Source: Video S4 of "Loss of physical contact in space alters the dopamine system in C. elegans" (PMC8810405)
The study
The authors grow C. elegans in liquid in spaceflight or in simulated microgravity (rotation on a 3D clinostat), and study dopamine, movement, body size and the role of physical contact.

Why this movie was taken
It compares day 1 adults of strain TG2435 (vtIs1 [dat-1p::GFP + rol-6]; GFP marks dopamine neurons), cultured for 4 days from L1 larvae in bags of liquid food. Three rows: top, normal gravity (1G); middle, 3D clinorotation; bottom, with polyethylene microspheres (250-300 µm across, same density as water). The bottom heading says "1G control", but its inset says "3D clinostat + beads (µG)"; the heading is probably a mistake. Left: greyscale live views of worms in the culture bags, by stereomicroscope; the round objects in the bottom row are the beads. Right: still image of one worm per condition, scale bar 300 µm. No scale for the live views, no clock; playback speed is not stated, and the three clips may not all play at once. In the paper's movement assay, swimming was prompted by gently pushing the bag from outside.

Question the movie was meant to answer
Do swimming movement and body size differ between worms grown at 1G, under clinorotation, and under clinorotation with beads?

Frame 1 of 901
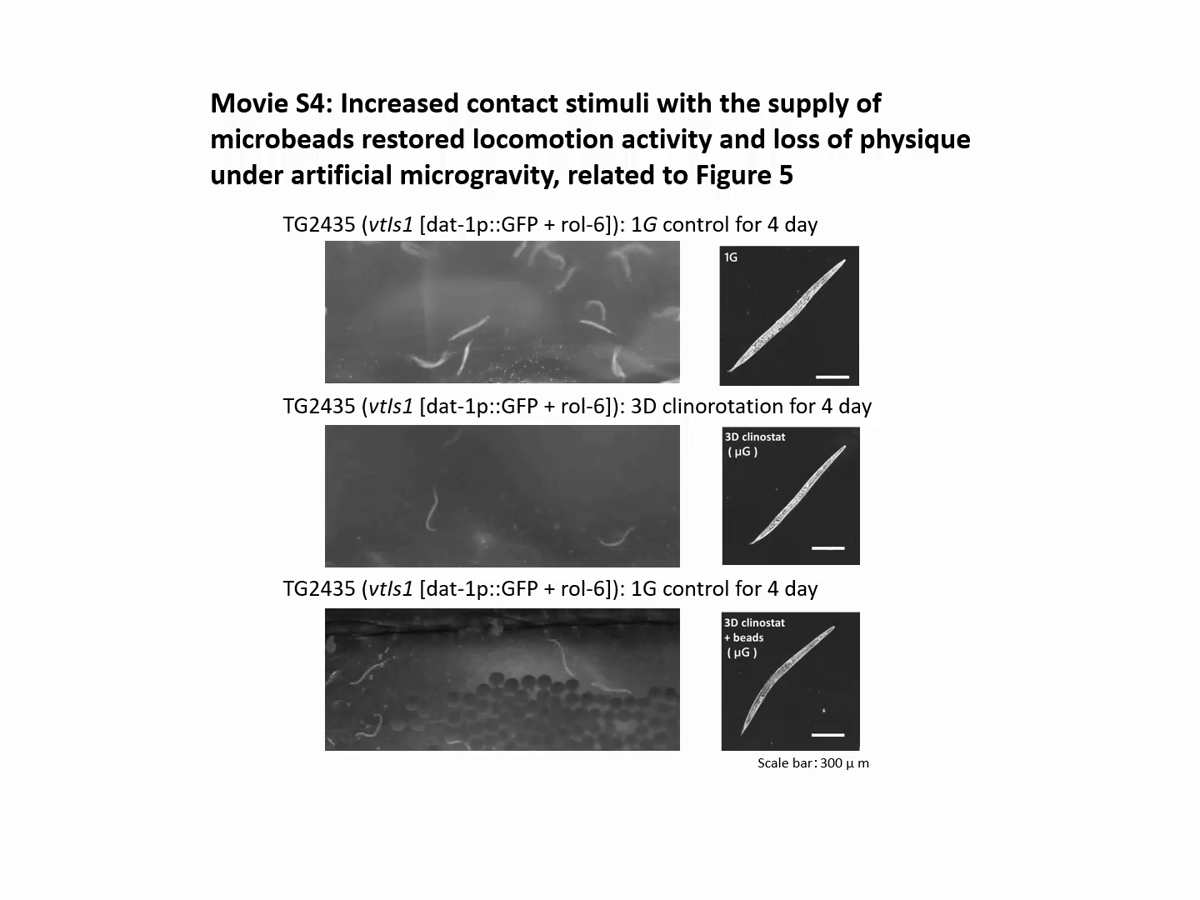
These are young adult nematodes in liquid, which swim by passing alternating dorsal and ventral bends along the body as cholinergic motor neurons contract body-wall muscle on one side and GABAergic neurons relax the other. From other work, hermaphrodites have eight dopamine neurons (CEP, ADE and PDE) with sensory endings in the cuticle that detect touch, and dopamine tunes locomotion. The GFP marking them cannot be resolved here, so any dopamine change must be inferred. The rol-6 marker, which alters cuticle collagen and typically twists the body, may affect swimming in all three groups. The experiment asks whether worms reared under clinorotation, probably with less surface contact, move and grow less, and whether beads supply the missing touch.

At 1G, many stout worms are caught in postures from nearly straight to deeply hooked. The few clinorotated worms are slender and gently curved. With beads, thin worms lie beside a packed bed of spheres, some in shallow S-shapes, close enough for contact. In the stills the 1G worm is longest and thickest, the clinorotated one shorter and thinner; the bead-reared one is perhaps slightly longer than the latter but still slim. That is one animal per condition, and a single frame records posture, not swimming vigour.

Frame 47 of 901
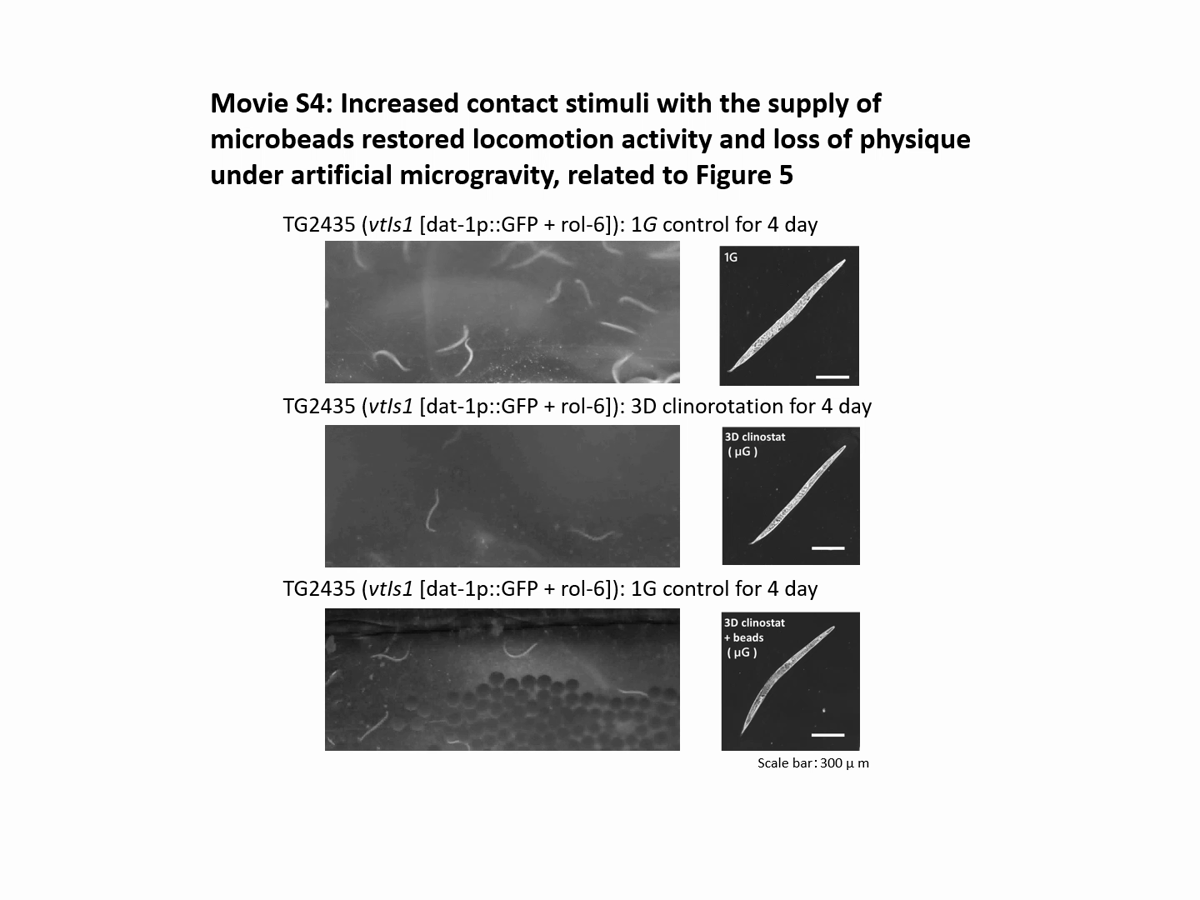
Worms in all three cultures are swimming, so the motor circuit that alternates dorsal and ventral contraction still works after clinorotation. One clinorotated worm swings from U to arch and back about every ten frames, four to five cycles here, and those strokes carry it about half a body length. The other clear worm only bends its ends slowly and stays in place, more like an idling animal than a swimmer. Since both share one clip and one rearing, the difference between them is individual.

At 1G most worms change posture repeatedly, and several bend more deeply, including two that come to overlap and probably touch. With beads, the worm above the bed also beats about every ten frames and travels roughly half its length. It keeps beating in open liquid, so immediate bead contact is not needed for each stroke; any benefit of touch may lie in earlier rearing, perhaps through dopamine. A second bead worm undulates along the edge of the bed. Rates cannot be compared between rows in real time, because playback speeds are unknown.

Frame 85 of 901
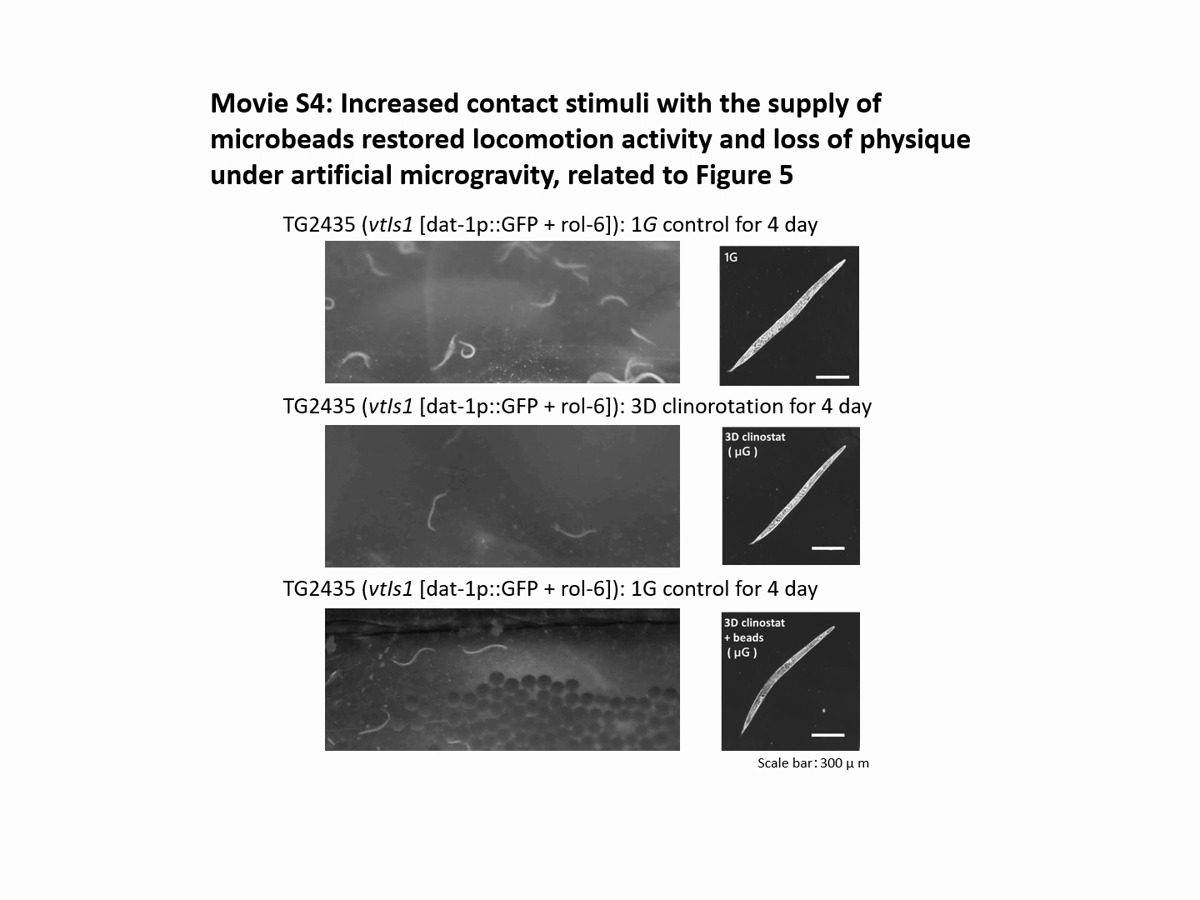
The swimming circuit keeps cycling in all three cultures, and bend depth varies most at 1G. There, one of the overlapping pair folds from a C through a wide loop into a nearly closed hook, while its partner straightens beside it. Such a curl needs strong, sustained contraction along one side of the body and relaxation opposite. It could be a turn or a response to its neighbour, and rol-6 twisting may add to it. These crowded worms also touch one another, so contact at 1G need not come only from the bag wall.

One clinorotated worm runs about four more shallow cycles and gains another half body length, so shallow strokes still propel it. Its companion only kinks slowly at one end and stays put. With beads, the swimmer above the bed cycles between U and arch as it travels toward another undulating worm, which advances to meet it. At the far end of the bed another worm swims down among the spheres, partly hidden between them, where cuticle touch is likely. None of this shows dopamine at work.

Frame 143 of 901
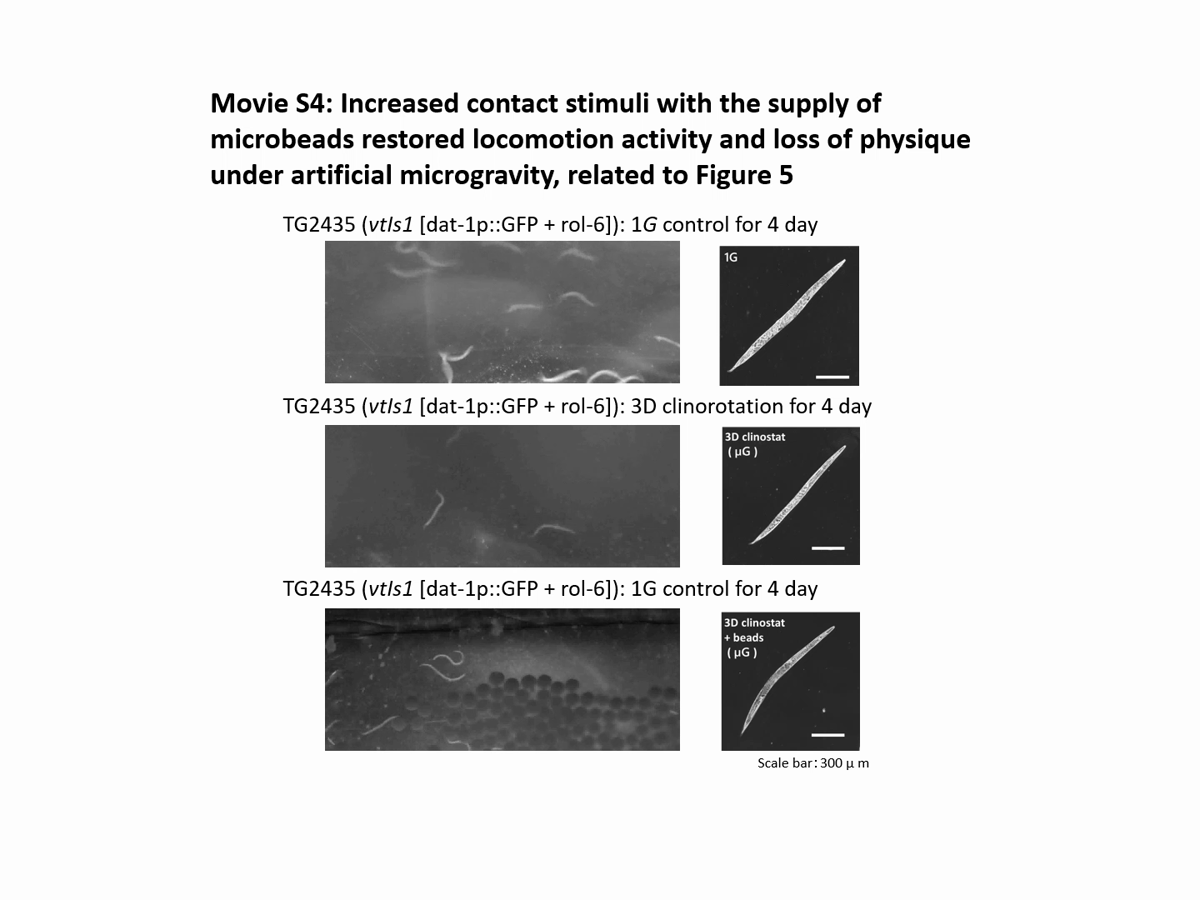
Two of the bead-reared worms swim into contact, and their bending does not stop at the first encounter. The swimmer above the bed and its neighbour close the gap, meet nearly end to end, cross, then lie close together, and both keep changing between U-shapes and S-shapes. Chance convergence in a confined bag is enough to explain the meeting. Touch probably stimulates cuticle mechanosensors, including dopaminergic CEP, ADE or PDE endings, but the frames show no dopamine release.

At 1G, the tightly hooked worm uncurls and its partner bends beside it; the two stay overlapped while bending, so the hook was a transient contraction rather than a fixed twist. The clinorotated worms remain apart. The swimmer among them repeats its shallow cycle five or six times and advances by nearly half its length, while its companion drifts slowly from a shallow S to nearly straight, taking tens of frames for a bend that the swimmer makes in five. Worm-to-worm touch is thus another contact source, alongside beads, that differs between these views.

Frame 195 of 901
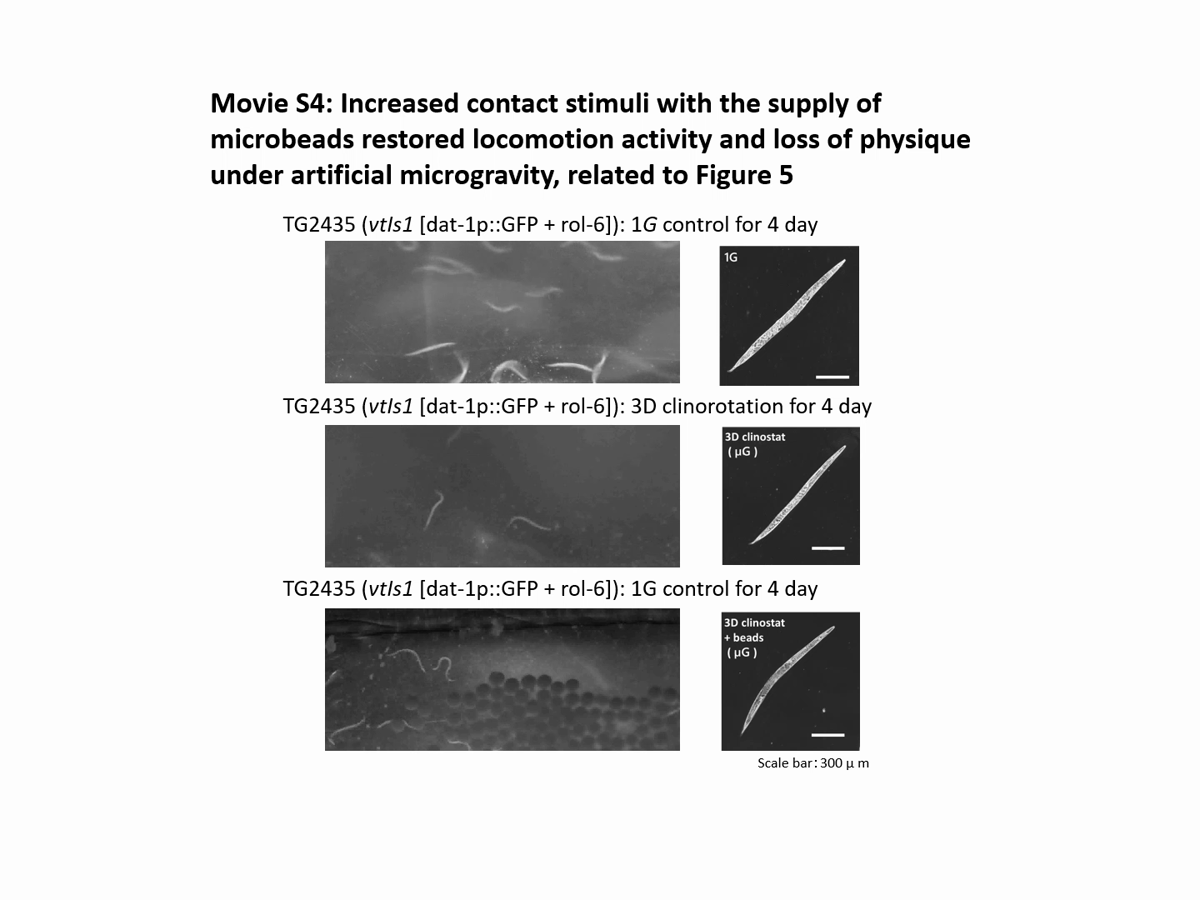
Contact between the two bead-reared worms is followed by a change of motor state in one of them. They form an X and a shared bend, then come apart. One undulates away, but the other curls one end into a nearly closed loop and keeps that end hooked while the rest of its body still bends. Such a curl needs sustained one-sided contraction, so slim muscle after bead rearing can still bend the body deeply. A touch-evoked turn would look like this; a spontaneous turn would too, and the timing cannot separate them.

At 1G, the overlapped pair also parts: one worm arches tightly, then passes through a shallow U to nearly straight, while its partner moves out of view.

The clinorotated swimmer keeps cycling about every ten frames, with slightly fuller bends, and gains another half body length. Its slow companion deepens into a C and then relaxes. Circuit and muscle can thus produce rhythm and moderate curvature after clinorotation, and the slow worm does not stand for its group.

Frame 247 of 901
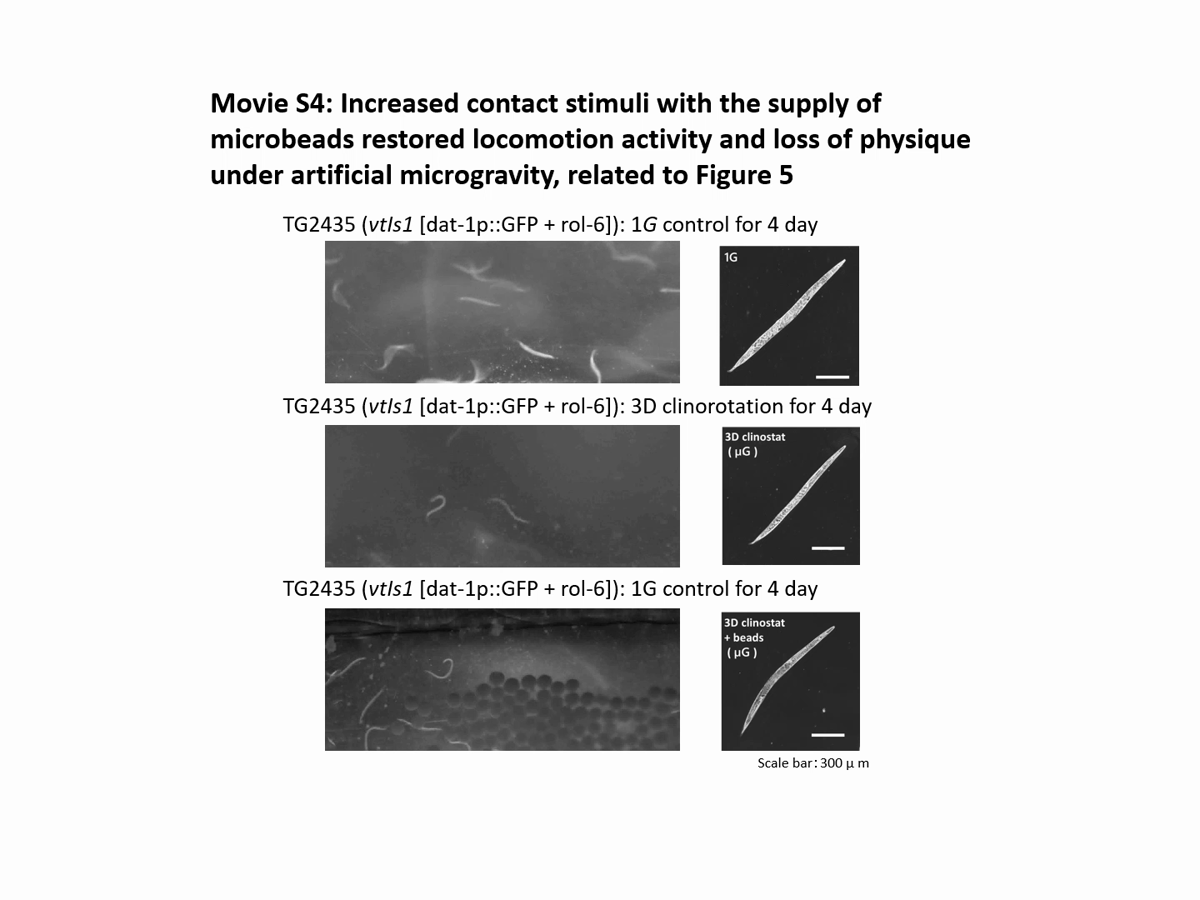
The slow clinorotated worm folds, over about fifteen frames, from a shallow S into a pronounced hook concentrated toward one end and keeps it, so its muscle can shorten strongly on one side. It does not travel. Its companion meanwhile runs about five full cycles, with some of its deepest bends yet, and swims another half body length. The hook is therefore a local head or tail bend or a turn in one idling worm, not the group's way of swimming.

The bead-reared worm keeps one end curled throughout, closing into a loop twice and reopening into a hook, while its former neighbour undulates away. Its bending has been biased to one side since the pair separated, for about seven swim cycles of other worms, so touch or some other cue may have switched it from swimming into a long turn.

At 1G, one near-straight worm folds into a hook and another runs from S through U and arch to nearly straight, while two others bend only shallowly. Peak curvature is therefore a poor measure of group activity; stroke frequency and travel probably matter more.

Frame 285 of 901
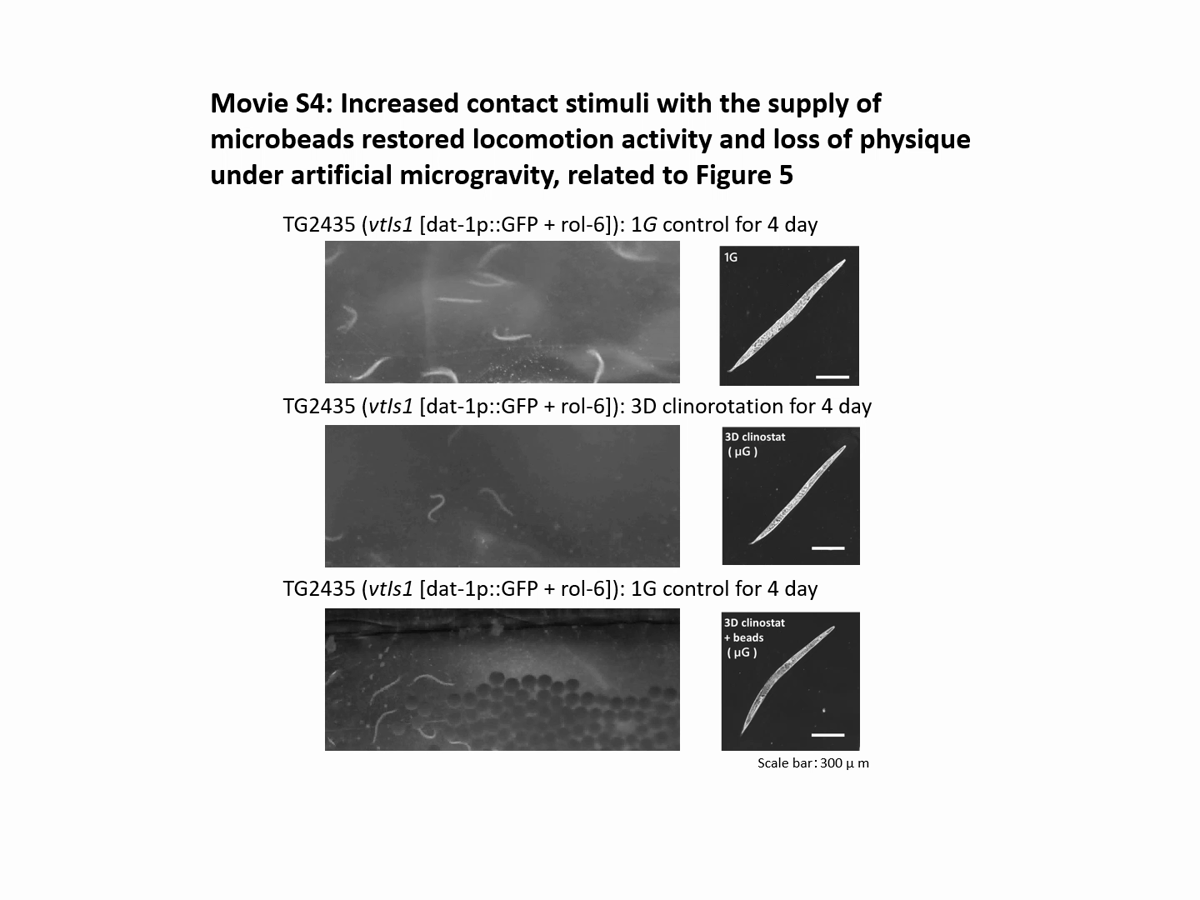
One clinorotated worm now holds its bend instead of alternating, while its neighbour keeps swimming. The held worm keeps its hooked posture and only reorients and loosens it slightly, whereas the neighbour completes about four cycles beside it, though it advances less than before. Since both share one clip, playback speed cannot explain the difference. Motor neurons are probably sustaining contraction on one side without handing over to the opposite side; a slow turn, a quiescent state or rol-6 twisting could look similar. In other work, adult worms kept in liquid alternate swimming with quiescent bouts lasting minutes [PMC2834598]. A third worm's tip begins to show at the edge of this view.

At 1G, one worm lies straight for about nine frames, then starts beating about every eight frames, so pauses interrupt the rhythm here too. The bead-reared worm opens its long-held curl and resumes U-to-arch strokes, showing that one-sided bending of that kind can end in renewed swimming.

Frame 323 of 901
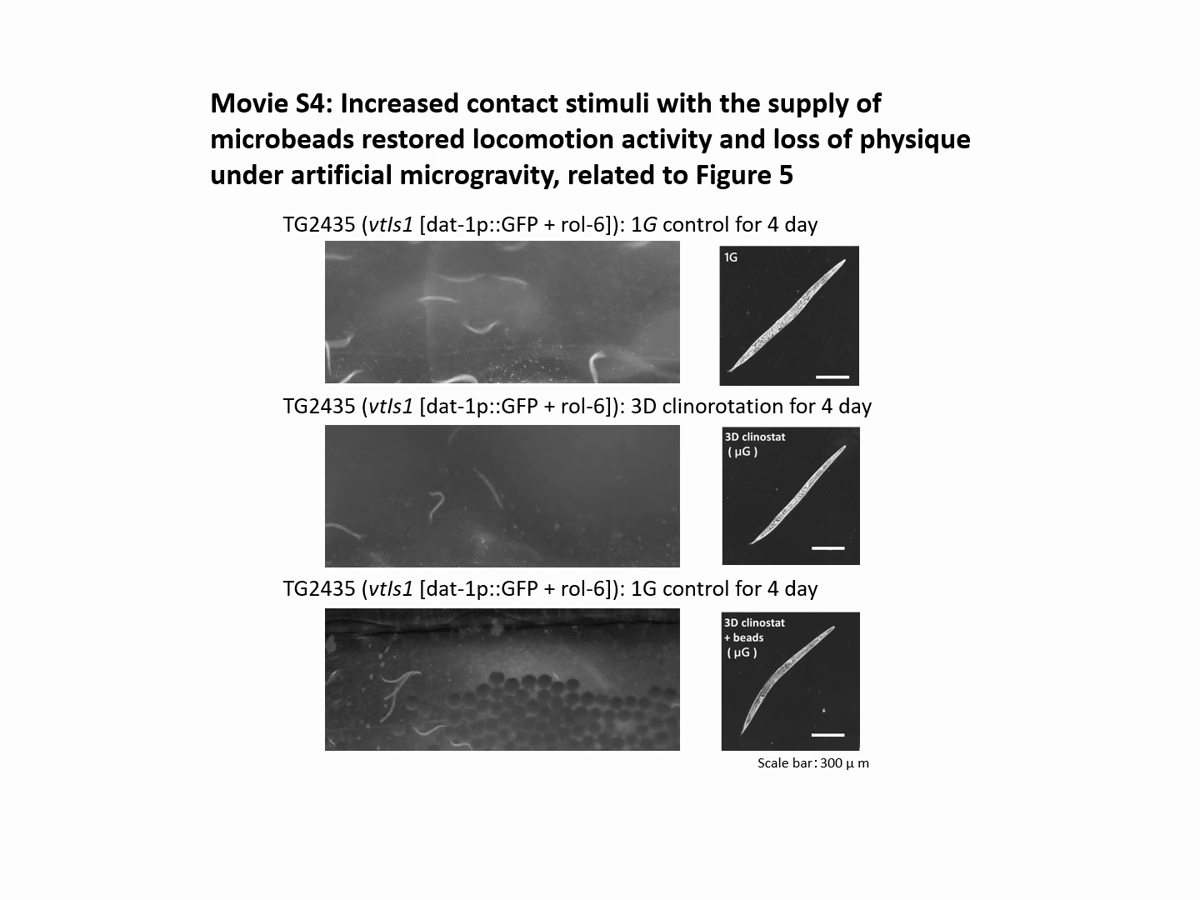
The hooked clinorotated worm still does not hand over contraction to its other side, keeping a question-mark shape throughout. Its neighbour beats steadily at first, then slows and lies nearly straight for several frames, so even a regular swimmer pauses. A third worm swims into view at the edge, reversing its curvature repeatedly as it comes, evidence that clinorotated worms also travel. The held bend is probably a stop in rhythmic drive in one animal, though a body held by rol-6 twisting remains possible.

At 1G, one worm stays nearly straight through about two stroke periods before it arches and beats again, while another runs through arch, straight and U. Short pauses are therefore not peculiar to clinorotation.

The bead-reared swimmer meets its neighbours again, overlapping in a branched shape while still bending. This second contact, unlike the first, is not followed by a long curl in these frames, which weakens the idea that touch alone triggered it. At the top of the bed, one end of a hidden worm pokes out between the spheres.

